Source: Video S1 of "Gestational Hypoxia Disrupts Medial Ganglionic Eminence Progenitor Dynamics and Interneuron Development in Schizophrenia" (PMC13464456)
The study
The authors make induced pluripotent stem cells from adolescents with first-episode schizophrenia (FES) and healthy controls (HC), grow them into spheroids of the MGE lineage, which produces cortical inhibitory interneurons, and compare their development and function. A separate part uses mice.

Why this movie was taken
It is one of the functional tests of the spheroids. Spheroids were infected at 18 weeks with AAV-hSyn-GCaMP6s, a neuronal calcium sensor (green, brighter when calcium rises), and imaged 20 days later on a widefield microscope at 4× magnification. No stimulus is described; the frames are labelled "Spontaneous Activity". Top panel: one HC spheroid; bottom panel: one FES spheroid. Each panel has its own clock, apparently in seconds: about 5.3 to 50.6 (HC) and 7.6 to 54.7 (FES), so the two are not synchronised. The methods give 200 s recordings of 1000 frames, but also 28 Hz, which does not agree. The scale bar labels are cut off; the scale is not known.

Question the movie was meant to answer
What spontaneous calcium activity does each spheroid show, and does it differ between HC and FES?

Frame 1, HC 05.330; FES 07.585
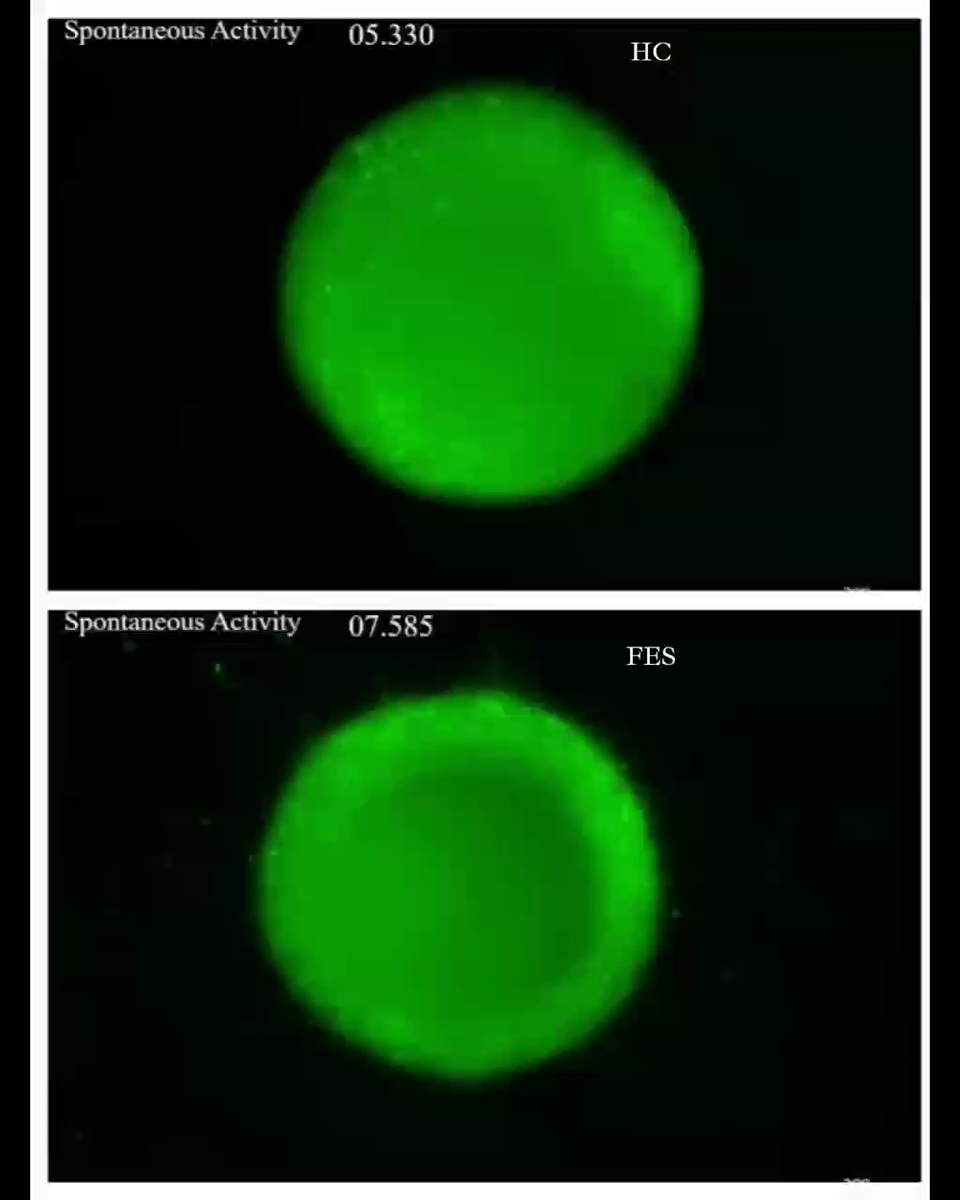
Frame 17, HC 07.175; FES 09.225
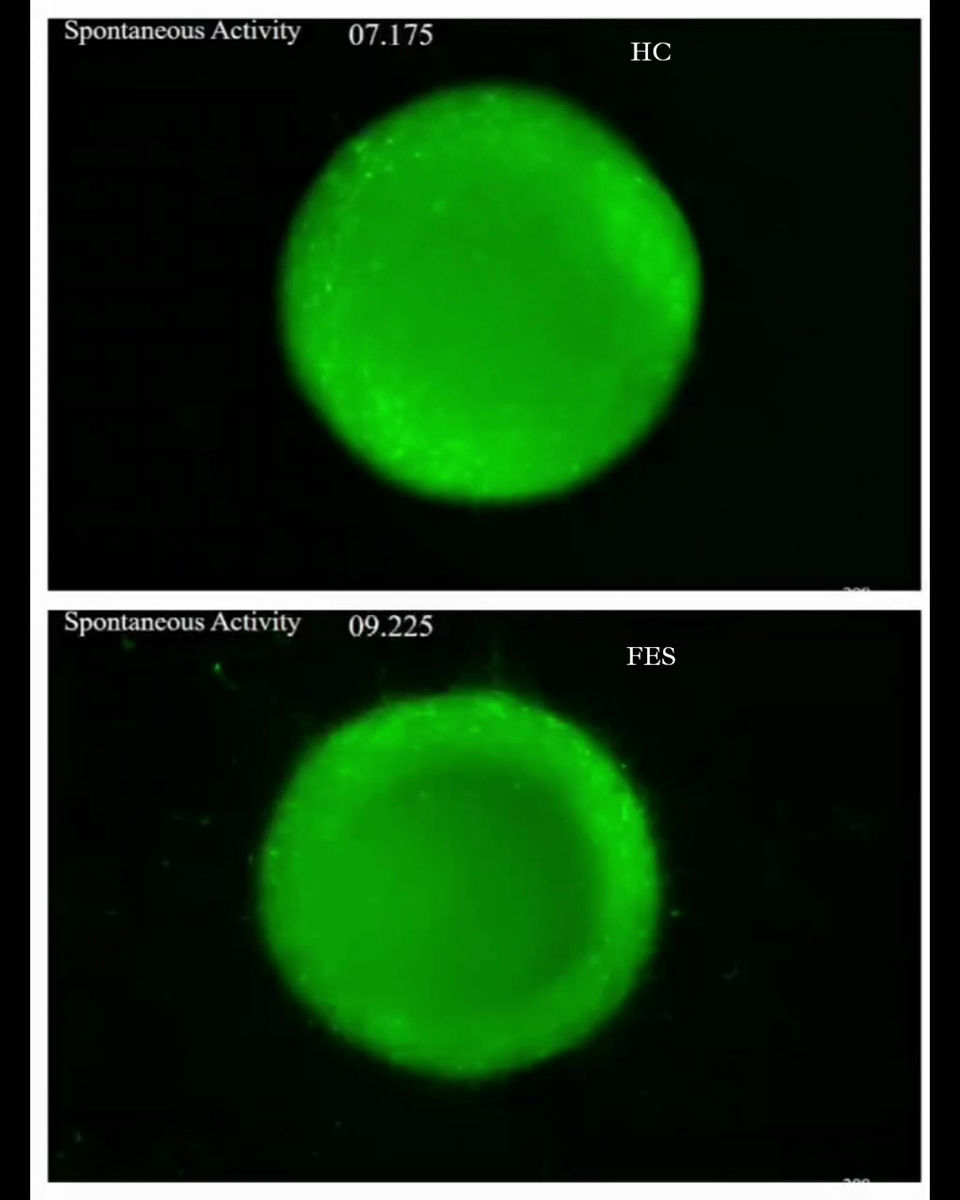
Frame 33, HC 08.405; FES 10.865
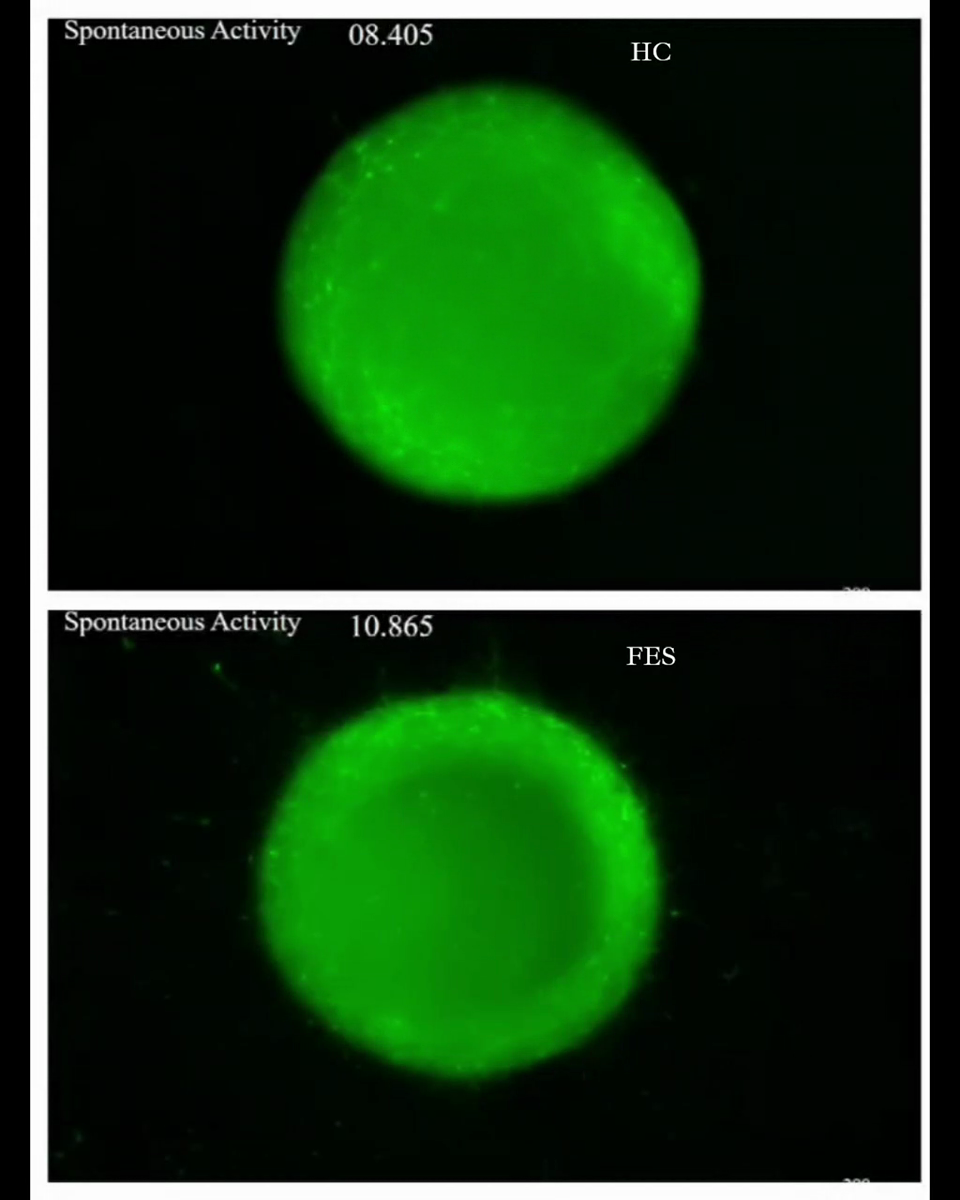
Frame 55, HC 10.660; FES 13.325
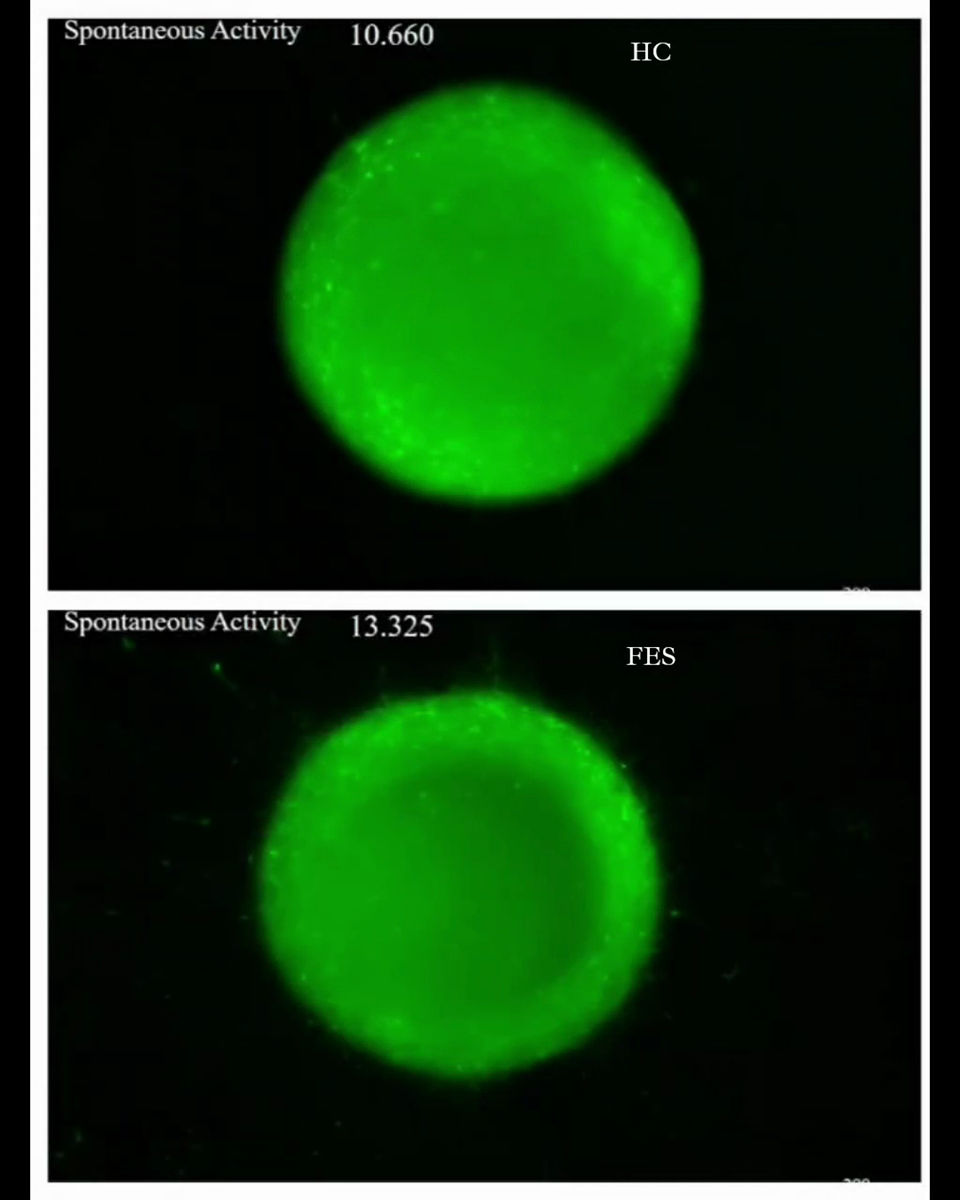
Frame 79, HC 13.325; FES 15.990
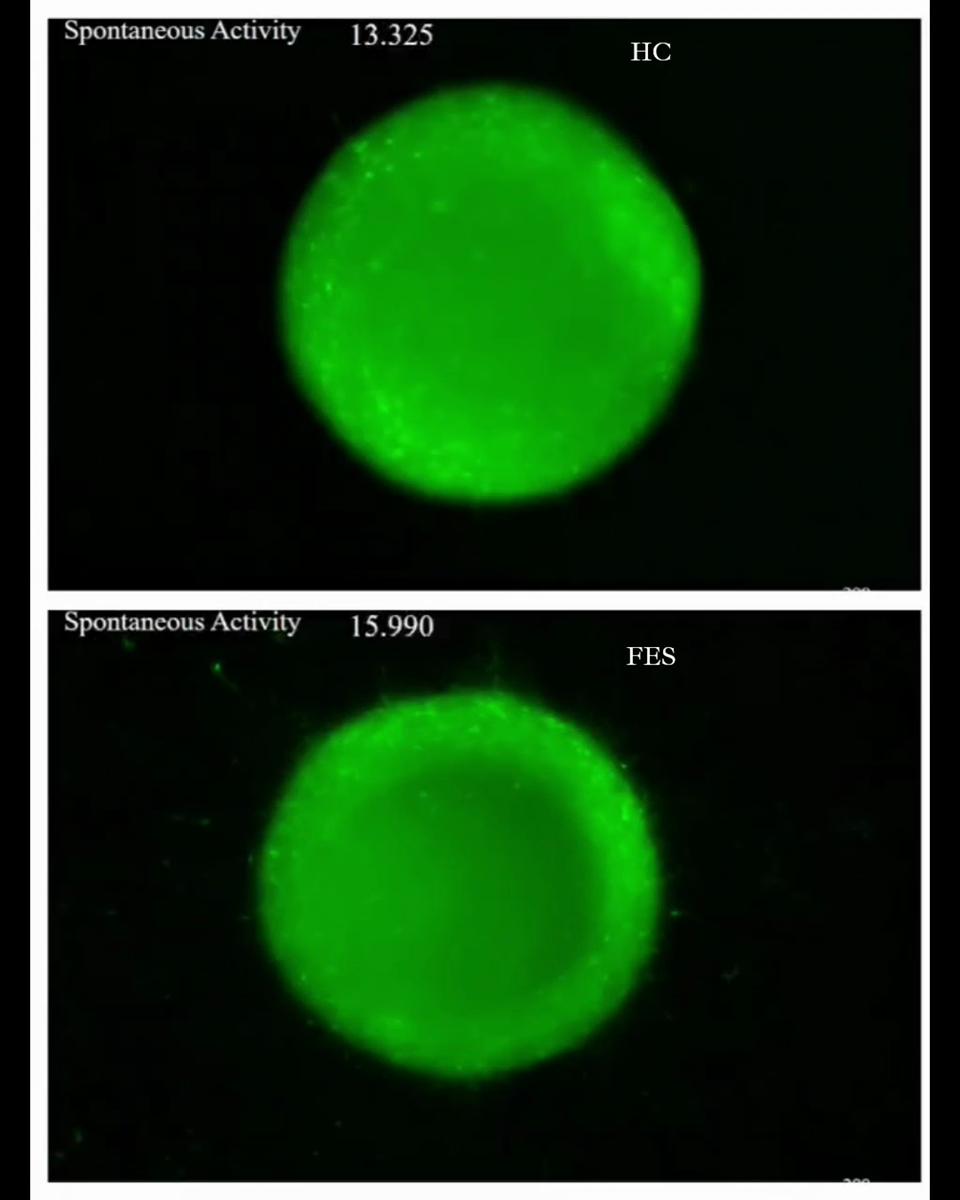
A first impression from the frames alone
FES neurons carry the sensor but show no shared calcium rise for about 47 s. Seen: the FES rim is at least as bright as the HC tissue, yet by the notes' measurement no part of rim or interior gains even 1% within a second, while the HC margin gains 7-27% fourteen times. This is an all-or-none contrast rather than a slower or smaller version of the same rhythm. Inference: the FES network may lie below the threshold for collective ignition through weaker coupling, lower excitability or fewer drive cells; asynchronous firing averaged away by widefield light is also possible. One spheroid per group cannot assign this to disease.

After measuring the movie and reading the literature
Patient spheroid lacks the control's shared calcium bursts
In this movie one healthy-control brain spheroid brightens as a whole 14 times in about 45 seconds while one patient spheroid only dims slowly; the authors report this contrast themselves, and video compression could hide a shared patient signal of about 1% or less.

What cannot be tested comes first. There is one control (HC) and one patient (FES) spheroid, no other movie, no stimulation and no single-cell resolution. Disease and mechanism are therefore untested.

What is seen is clear. The control spheroid pulses as a whole: 14 times its rim brightens by 10-23% in about a second, and 897 of 897 tissue patches join. The patient spheroid has no such event. Its rim mean never gains over 0.25% in a second, at most 40 of 819 patches rise by 1% together, and patches vary almost independently (correlation 0.13 against 0.98). It otherwise fades slowly.

The first reader's contrast is real, but "no part gains even 1%" is not: 347 of 819 patches do. Most of this is compression, since 70% of abrupt patch rises fall at the 30-frame video refresh against 10% by chance. Not all of it is: 79 patches exceed 1% away from refreshes, whether from codec drift or local activity.

Compression also limits what silence means. Of 451 FES frame steps, 286 are near-copies. A control-shaped 1% rhythm added to the FES panel could vanish on re-encoding, while 2% survived at moderate settings but not at coarse ones. Refresh frames alone exclude about 2% but not 1%. My encoder did not match the original's share of copied frames, so this limit is approximate. The safe statement is that shared activity is at least several-fold smaller than in the control, not absent.

Equal displayed brightness does not show equal sensor, because Fig. 1K plots FES lower than HC.

The source paper reports the result and cites this video for it. Fig. 1K shows an oscillating and a nearly flat trace; electrode recordings from eight spheroids per group show few active electrodes and near-zero synchrony. Yet the plotted FES trace has bumps of about 1-2.5% by eye, against a strict all-or-none reading. The plot labels its axis "Days" and shows 8 control rises in 40 units where the movie has 14 in about 45 s. I found no calcium sample size, and Fig. S2F could not be opened.

The nearest independent result I opened is reduced synchronous calcium activity in schizophrenia NRXN1-deletion organoids; schizophrenia interneurons also fire less in co-culture. A network below its ignition threshold stays possible but undecided, beside low excitability, few active cells, asynchronous firing, low sensor load and poor health. This is a true contrast, slightly overstated, and the paper's own.

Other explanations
1. Small shared rhythm hidden by the codec (about 30%). For: 1% vanishes at crf 24; Fig. 1K bumps. Against: refresh-frame scatter excludes about 2%; tile correlation only 0.13.
2. Asynchronous or local firing averaged by widefield light (about 35%, may coexist). For: 79 tiles rise over 1% outside refresh windows; FES electrodes record up to about 0.6 Hz weighted rate. Against: few electrodes active; the tile rises may be codec drift. Untestable per cell here.
3. Weaker sensor load or more static background in FES (about 20% as a major contributor). For: displayed rims are equal (147.7 and 147.5) but Fig. 1K gives FES about 1,600-1,650 and HC about 2,100-2,350 a.u., so scaling may differ. Against: FES puncta visible; the MEA shortfall needs no sensor.
4. Poor health, core loss or focus (about 15%). For: dark interior, fading about 7%. Against: rim bright, fading 2%. No KCl test.
5. Choice of spheroid or window (about 25%). One trace per group; no calcium n found.
6. Frozen panel (under 3%). Clock advances, tissue dims steadily.

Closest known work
Nearest apart from the source: PMC10290702 (opened): forebrain organoids from a schizophrenia NRXN1-deletion donor, GCaMP at about 4 months; spontaneous transient frequency and synchronous firing rate fall, amplitude unchanged. Same direction; differs in mutation-defined donor, forebrain tissue and reduction rather than near-absence.
PMC13464456 (source, opened): the same movie and the same claim, so nothing about the contrast is left as new. What I add is only a limit (shared FES signal likely below about 2%) and the mismatch between plot and movie.
PMC9832822 (opened): depressed-patient GABA interneurons and ventral forebrain organoids with weaker calcium signalling; different disease, interneuron test used KCl.
PMC6882825 (opened): schizophrenia iPSC interneurons in 2D co-culture with pyramidal neurons, lower action potential frequency; no spheroid bursts.
PMC7581002 (opened): healthy cortical spheroids with synchronous calcium oscillations, blocked by TTX and muscimol; different tissue with astrocytes, no disease comparison.
PMC7168850 (not opened, listing only): MEA of bipolar organoids.

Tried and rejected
Frozen FES panel: rejected. Saturation: none. Real local FES transients: not established; 70% of abrupt tile rises sit at refreshes, but 79 tiles over 1% remain outside them, so not fully rejected either. FES rise in frames 4-8: codec start-up, excluded by starting after frame 30. Timing match between the two larger FES bumps and HC rises in Fig. 1K: by eye only, other bumps do not match; treated as chance. Equal display brightness as proof of equal sensor: rejected. The first refresh-frame test failed with an index error, rerun in a check. My re-encoding did not reproduce the original duplicate fraction without a signal (0.96-0.97 against 0.64), so the limit is approximate; taken alone that gap could even hint at a small FES signal, or at extra camera noise.

